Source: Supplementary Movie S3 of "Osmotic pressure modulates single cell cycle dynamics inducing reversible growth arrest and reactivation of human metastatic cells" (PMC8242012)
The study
The authors raise the osmolality of the culture medium with polyethylene glycol (PEG 300) and follow single human breast cancer cells by time-lapse imaging, measuring cell cycle, nuclear size, proliferation and migration.

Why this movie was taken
It is part of the migration analysis. Cells are MDA-MB-231 carrying the FUCCI2 reporter: red is mCherry-hCdt1 (G1), green is mVenus-hGeminin (S/G2/M), overlaid on phase contrast. Left panel: control medium, 320 mOsm/kg. Right panel: PEG++, 460 mOsm/kg. Cells were in their medium for 24 h before imaging. A circle marks one tracked cell per panel; the line is its trajectory from tracking the nucleus centre, blue for control and red for PEG++. Images were taken every 30 min with a 10x objective. Each panel has its own clock in hours (left to 29.0 h, right to 82.5 h), so the two may not run in step. Scale bars 50 µm. Background tints differ between panels.

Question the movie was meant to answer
How does a cell move over time in control medium and in PEG++ medium, and does its movement differ between the two?

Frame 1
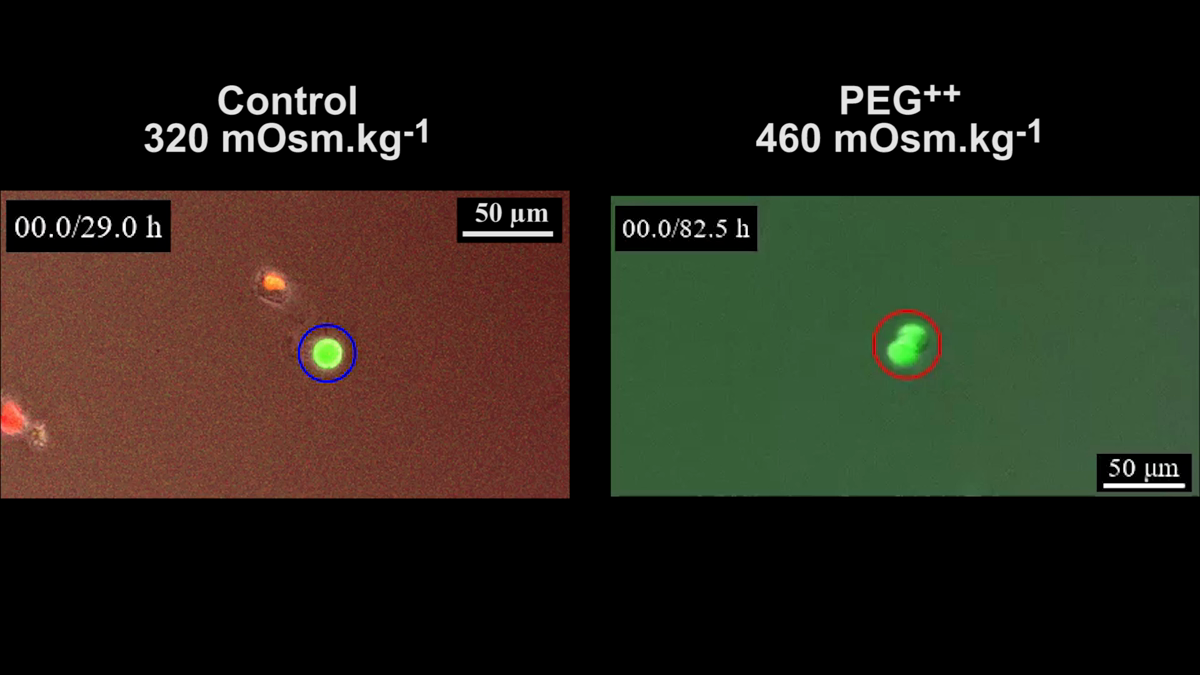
These are MDA-MB-231 cells, metastatic breast cancer cells that normally crawl alone as mesenchymal cells: actin polymerisation pushes out a leading edge, adhesions grip the substrate, and myosin contraction pulls the rear and nucleus along. PEG 300 raises osmolality and draws water out of the cell, concentrating cytoplasm and nucleus. After 24 h in medium the immediate shrinkage is over, so the experiment probes migration under sustained hyperosmotic load. FUCCI2 adds cell cycle phase: hCdt1 accumulates in G1, and hGeminin from S phase until APC/C destroys it around mitotic exit.

Both tracked cells appear to be in division, so neither is yet polarised to crawl, and no trajectory has been drawn. The control cell is a compact sphere filled with hGeminin, as expected of a mitotic cell that has retracted its adhesions and lost its nuclear envelope. The PEG++ cell has two joined lobes, both hGeminin-rich, which suggests cytokinesis with degradation of the reporter still incomplete; two touching cells cannot be excluded from one frame. Near the control cell, a neighbour carries mixed signal, possibly at the G1/S transition, and another at the field edge is hCdt1-positive, in G1. Starting at division probably means that each track follows a daughter from birth, over 29 h in control and 82.5 h in PEG++.

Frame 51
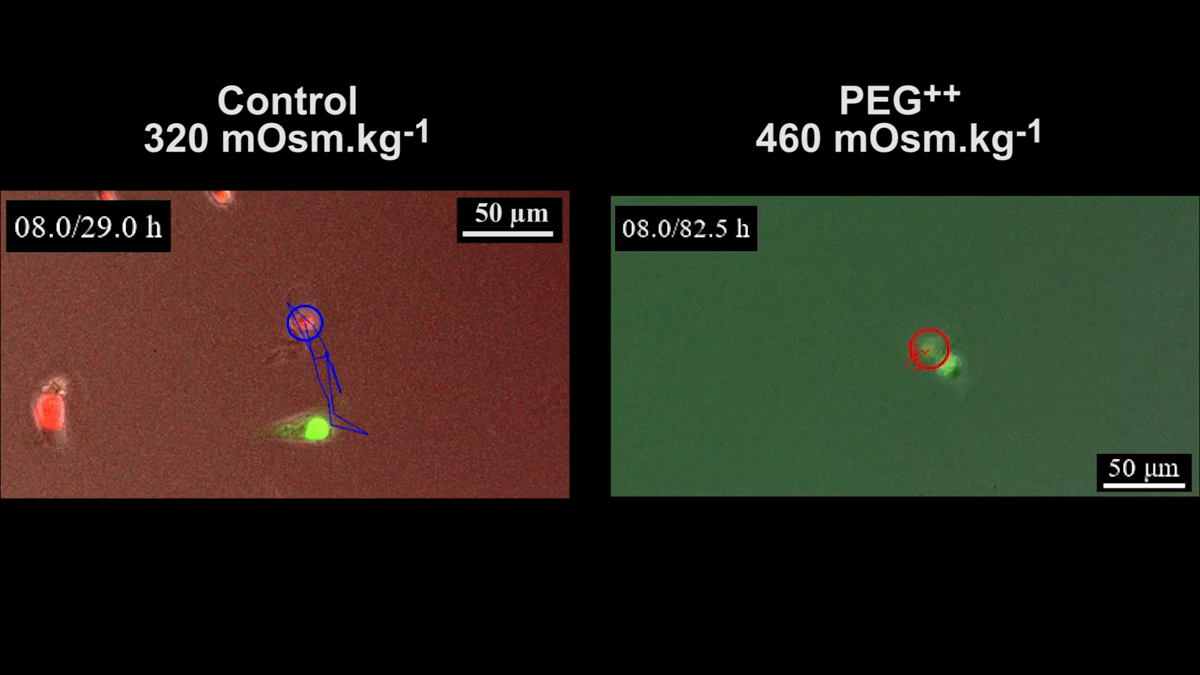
The control daughter has become a motile G1 cell, while the PEG++ daughter stays almost where it was born. In control, the mitotic cell divides within the first hour; hGeminin falls to a faint residue over the next few hours, consistent with APC/C-driven destruction, and hCdt1 is visible by about 4 h. The tracked daughter shuttles back and forth over roughly 85 µm at about 34 µm/h, ending only about 20 µm from its start: active but not persistent, probably because it repeatedly rebuilds its protrusive front at the opposite end. The neighbour shifts from mixed signal to mainly hGeminin, supporting the earlier reading of G1/S, and spreads and migrates too.

In PEG++, hGeminin drops sharply within an hour as the two lobes part and shift against each other, which favours cytokinesis over two touching cells. Mitotic exit therefore proceeds, but clearance is incomplete: at 8 h one daughter still carries strong hGeminin-channel signal and the tracked one a weaker, mixed signal. Slow APC/C-driven destruction could explain this, as could import of leftover reporter into a small nucleus. The daughters stay compact and overlap from about 2.5 to 7.5 h, so which one is followed early is uncertain, but the track stays within about 20 µm. Weak respreading or protrusion in the water-depleted cell could explain that.

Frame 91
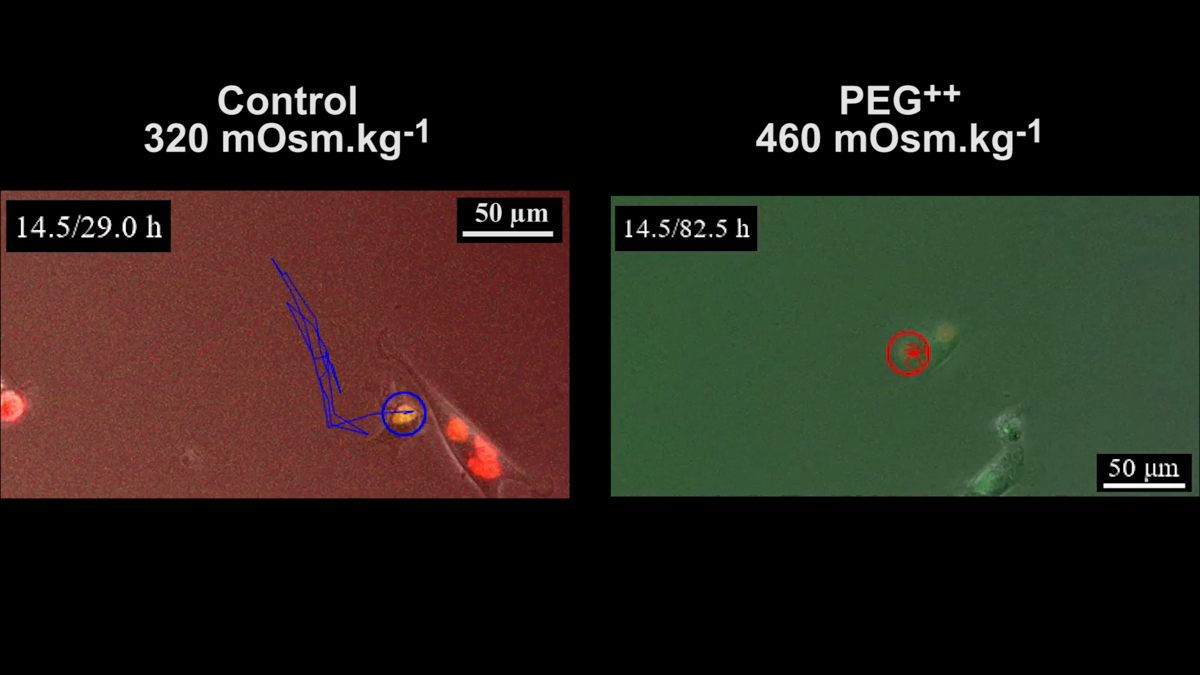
The control daughter keeps migrating and probably reaches the G1/S transition. It completes another reversal, then turns toward a neighbour and ends about 75 µm from its 8 h position. From about 12.5 h its hCdt1-positive nucleus also gains hGeminin signal, as expected when APC/C-Cdh1 activity falls.

Next to it, an hCdt1-positive cell with two nuclear bodies meets the hGeminin-rich neighbour by 10 h. Half an hour later both hCdt1 nuclei have taken on hGeminin, by 11 h all three carry both reporters, and by 14 h three hCdt1-dominated nuclei lie in one elongated body. The transfer is too quick for an ordinary G1/S transition, so cell fusion is the likeliest reading: hGeminin enters the partner's nuclei, then G1 APC/C activity probably destroys it in the shared cytoplasm. Tight overlap remains possible.

In PEG++, the tracked daughter barely moves. Its sister spreads slightly and keeps nuclear hGeminin until about 11 h, then loses it by about 14 h as hCdt1 comes up, so the entry into an hCdt1-only G1 is slow. Two other PEG++ cells come in together: a larger, elongated one with a hGeminin-positive nucleus, and a compact one that crawls off it. Hyperosmolality therefore does not immobilise every cell.

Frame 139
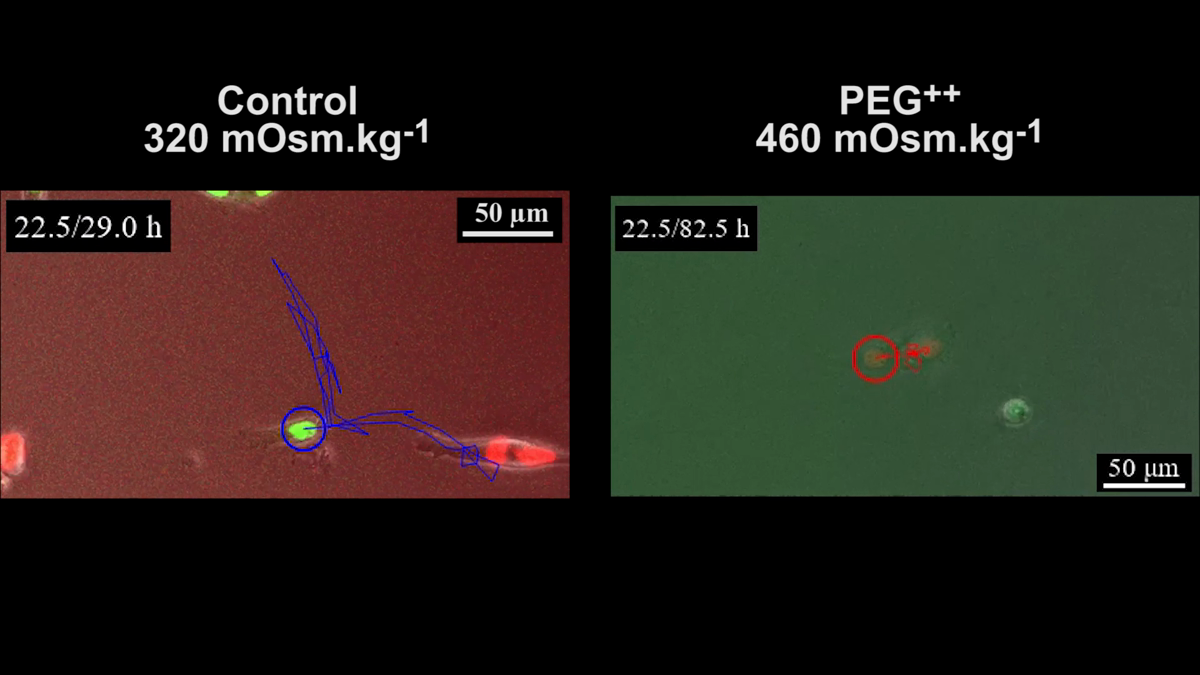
The control daughter enters S phase while it keeps crawling. hGeminin builds up while hCdt1 persists until about 17 h, then hCdt1 fades, leaving hGeminin alone by 19.5-20 h. In FUCCI2 cells, SCF-Skp2 degrades hCdt1 at this transition. The cell travels about 60 µm, loiters at 17-19.5 h beside the multinucleate cell, then retraces its path, covering roughly 70 µm in the last 1.5 h. They separate after apparent contact. The neighbour's nuclei stay clustered and hCdt1-positive, which favours a shared cytoplasm but does not prove fusion.

In PEG++, the tracked daughter finally creeps about 20 µm away from its sister, mostly before 17 h, so its motility is weak rather than absent. Both daughters show faint hCdt1 and no clear hGeminin gain, suggesting prolonged G1. The compact PEG++ cell stretches into a mobile spindle by about 16 h and keeps that shape until 19.5 h, then rounds up within half an hour; its hGeminin-channel signal suggests mitotic entry, though detachment is possible. The larger hGeminin-positive cell lingers at the field edge and drops out of view.

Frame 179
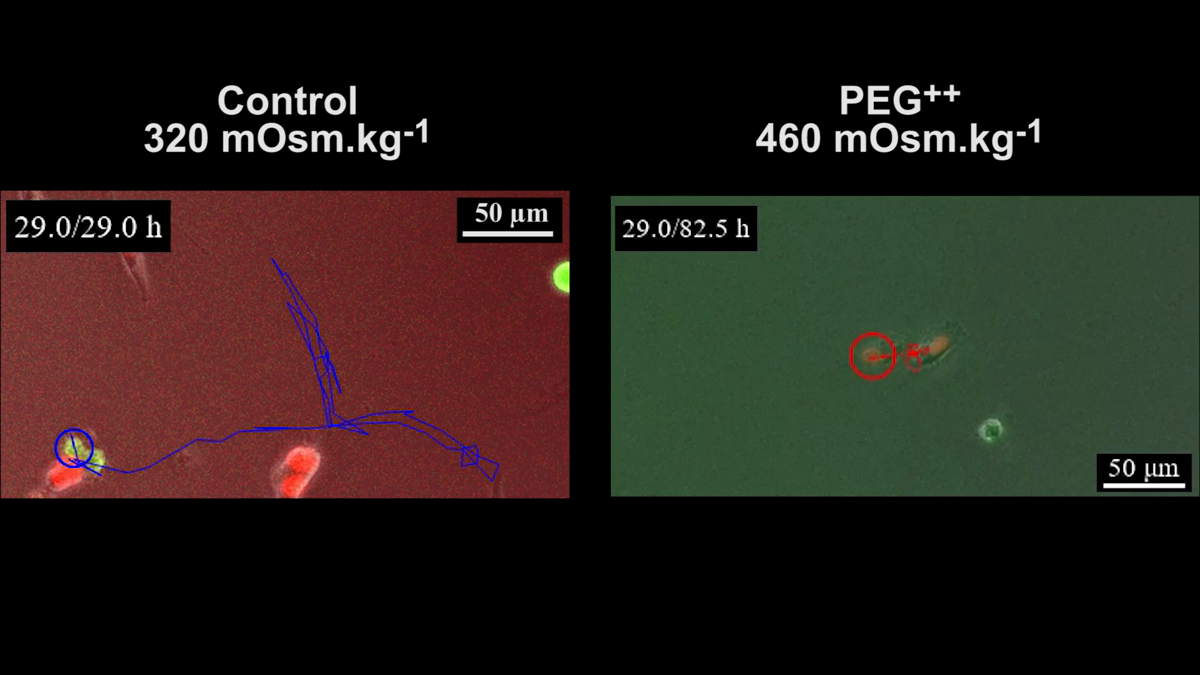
The control daughter migrates until late in the cycle, then divides. Still hGeminin-rich, it makes its most persistent run, about 120 µm between 23.5 and 26.5 h, before slowing beside an hCdt1-positive neighbour. At 28.5 h it rounds into an hGeminin-filled ball, as a cell in mitosis does, and at 29 h hGeminin is dimmer and split between two adjacent bodies, consistent with APC/C-driven destruction and cytokinesis. The 29 h track therefore probably spans birth to division; slowing fits adhesion loss before mitosis, though contact could contribute.

A small rounded hCdt1-positive body appears apart from the multinucleate cell at 23 h, close to where one of its nuclear masses lay half an hour before, so one nucleus may have belonged to an overlapping cell or left in a separating piece. The remaining cell still moves with paired hCdt1-positive nuclei.

In PEG++, the tracked daughter barely moves, staying within 5 µm. Its sister elongates, and hCdt1 becomes clearer in both, supporting prolonged G1. The other cell has stayed round about 9 h without visibly dividing, weakening the mitosis reading: mitotic arrest, detachment or death are all possible.

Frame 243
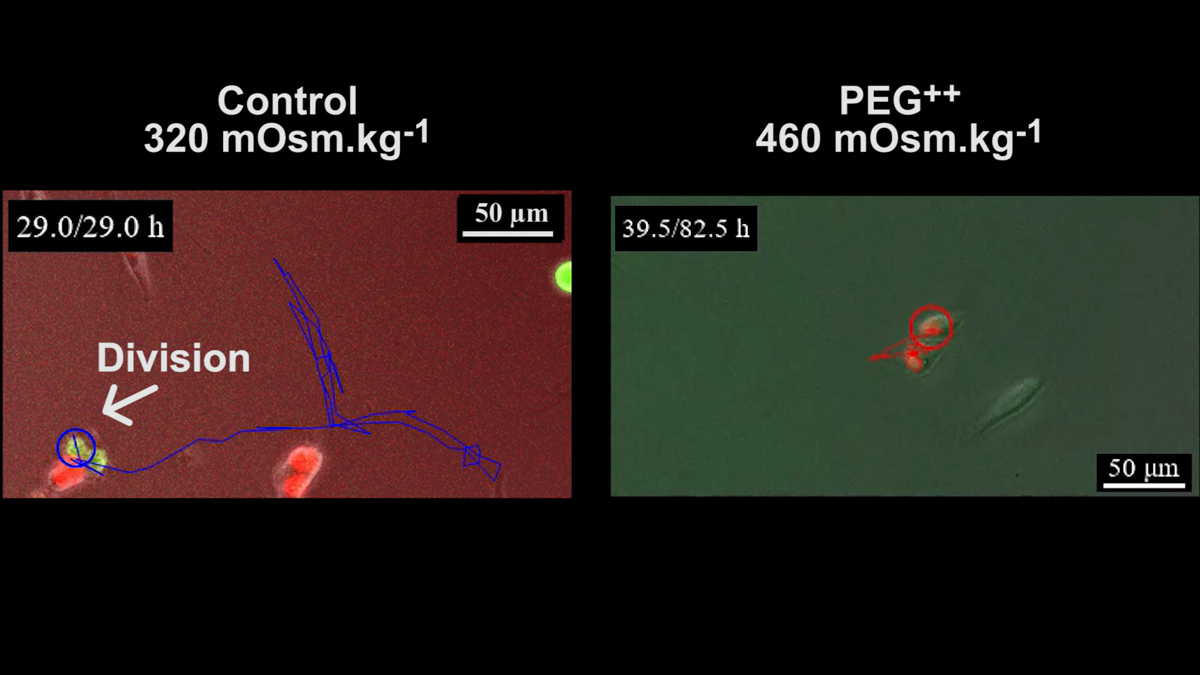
The PEG++ daughter is still in G1 at 39.5 h, longer than the control cell needed for its whole cycle. Both PEG++ sisters remain hCdt1-positive with no clear hGeminin gain, which strengthens the case for prolonged G1. The control record has ended at 29 h, and the authors label that event as division, supporting the birth-to-division reading.

The tracked PEG++ daughter now makes one of its larger moves, shifting about 40 µm back across its sister, mostly between 32 and 36 h, then nearly stopping. The pair stays in contact, so the daughter may be sliding around or being pulled by its spread sister. The two nuclei stay separate as they pass and each half-hour step is small, so this looks like real translocation of one cell.

The other PEG++ cell respreads from about 30 h into a long spindle by 34 h. That rules out the death I raised earlier. Only one cell emerges, so reversible rounding or exit from mitosis without division (slippage) both fit.

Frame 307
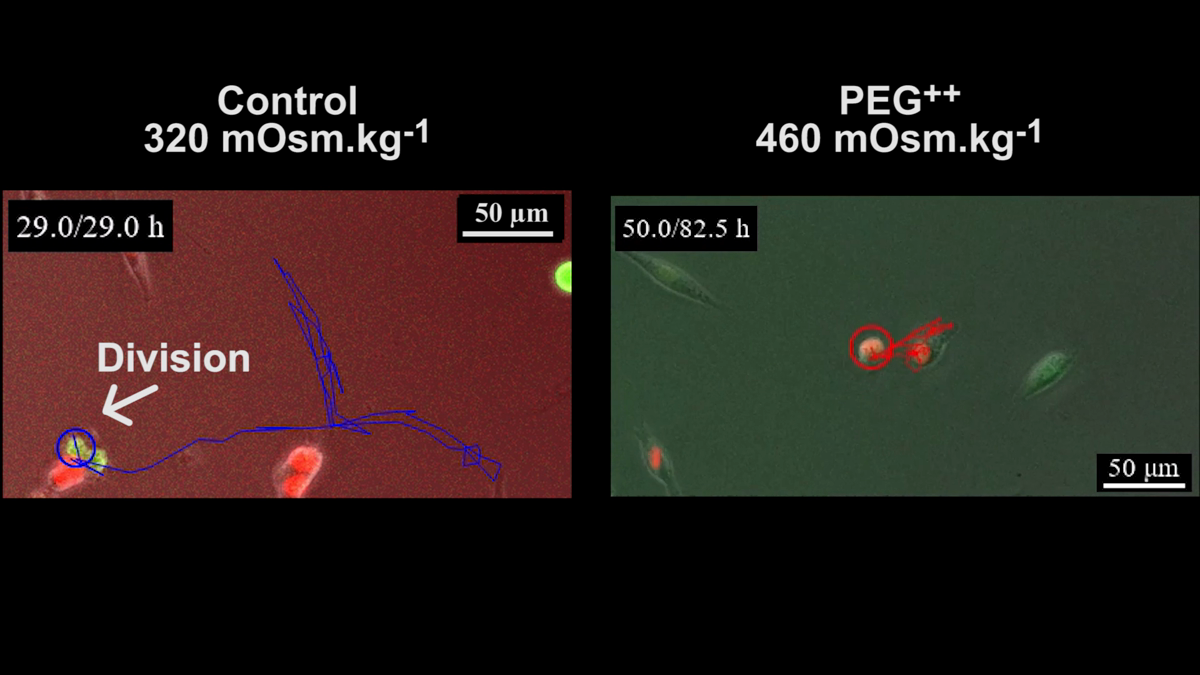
The PEG++ daughter now crawls in bursts, but each run reverses, so it gains little distance. It stays beside its sister until about 43 h, moves roughly 30 µm to the other side by 44.5 h, and extends a long process away from her. By 48 h it has returned. Between 48.5 and 49 h the track jumps nearly 50 µm across the pair, farther than any half-hour step of the control cell, and the circled cell is now round and bright. An elongated cell snapping back toward its rear attachment could do this, but the two sisters are so close that the track may instead have changed cells. Even without that jump, protrusion and traction are intact under hyperosmotic load, and my earlier emphasis on weak motility needs softening. The limit here looks more like lost persistence, perhaps because contact with the largely stationary sister holds it back. Both sisters remain hCdt1-positive, so G1 still continues at 50 h.

The other PEG++ cell drifts about 30 µm, shortens, and shows hGeminin-channel signal but no hCdt1. That weakens the slippage idea, since a G1 cell should rebuild hCdt1, although its reporter may be poorly expressed. Two more elongated cells enter from the edges, one hCdt1-positive and one with faint nuclear hGeminin.

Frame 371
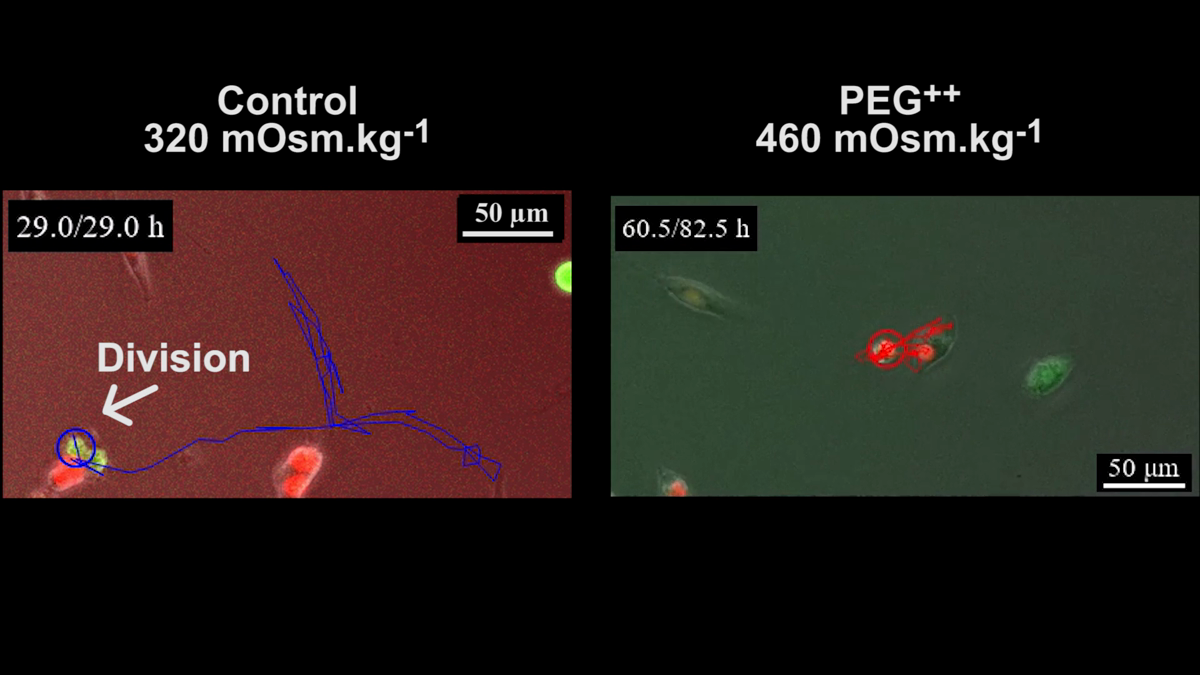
The PEG++ daughter stops making runs and stays rounded beside its sister, so the burst of motility before 50 h was temporary. Over 10.5 h it wanders within about 25 µm, ends only about 10 µm from where it began, and shows no long process. Its refractile cytoplasm lies on different sides of the hCdt1-positive nucleus at different times, so some of the tracked motion may be rocking or nuclear shifting on weak adhesions rather than crawling. The sister is also nearly stationary but keeps a broad, spread margin, so high osmolality alone does not dictate rounding. Both remain hCdt1-positive without clear hGeminin gain, extending apparent G1 past 60 h.

The other PEG++ cell elongates and travels about 40 µm out by about 54 h, then snaps back by 58-58.5 h and shortens. It therefore generates traction but also reverses, without a sister touching it, which weakens my contact-restraint idea as a general explanation. Its hGeminin-channel signal fills most of the cell body, making its phase uncertain. The spindle-shaped cell at the field edge shifts from nuclear hGeminin to a mixed signal as hCdt1 rises, much as the tracked pair did after division.

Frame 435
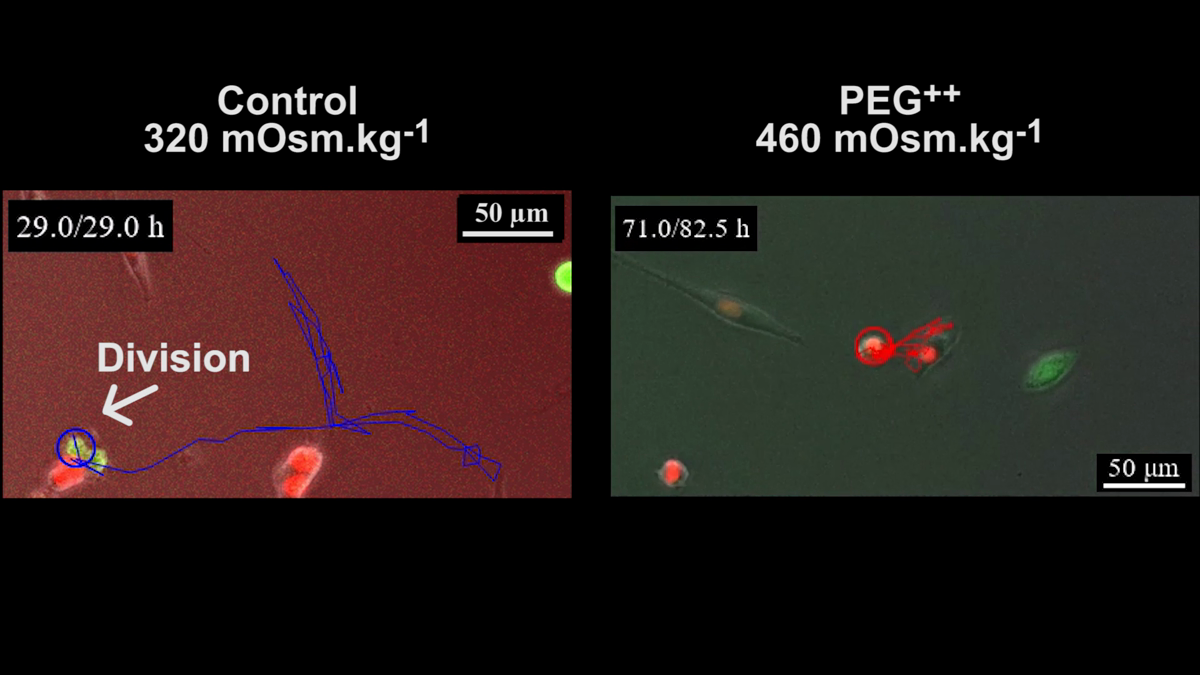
The PEG++ daughter remains a poorly spread G1 cell, and its motility stays low. It hovers against its sister until about 67.5 h, then shifts roughly 10 µm outward by 69 h and stops. Their nuclei end about 30-35 µm apart, up from about 15-20 µm at 62 h, so contact is loosening, yet no run follows. That further weakens contact restraint as the main brake; weak adhesion and poor polarisation now seem likelier. Both sisters stay hCdt1-positive without clear hGeminin gain, so apparent G1 exceeds 70 h. The daughter's rounding is therefore unlikely to be mitotic.

Other PEG++ cells respond differently. The spindle-shaped cell, whose nucleus is moving from mixed signal to mainly hCdt1, extends long processes at both ends from about 64 h, spans over 100 µm and advances its nucleus about 20-25 µm, so protrusion can still occur in this medium. No division is seen as its reporter changes, so it is probably a young cell slowly clearing hGeminin in early G1, though leaving S/G2 without mitosis is possible. The hGeminin-channel cell changes shape but travels little, while its signal slowly strengthens without hCdt1. An hCdt1-positive cell enters from the edge and becomes compact and round by 71 h.

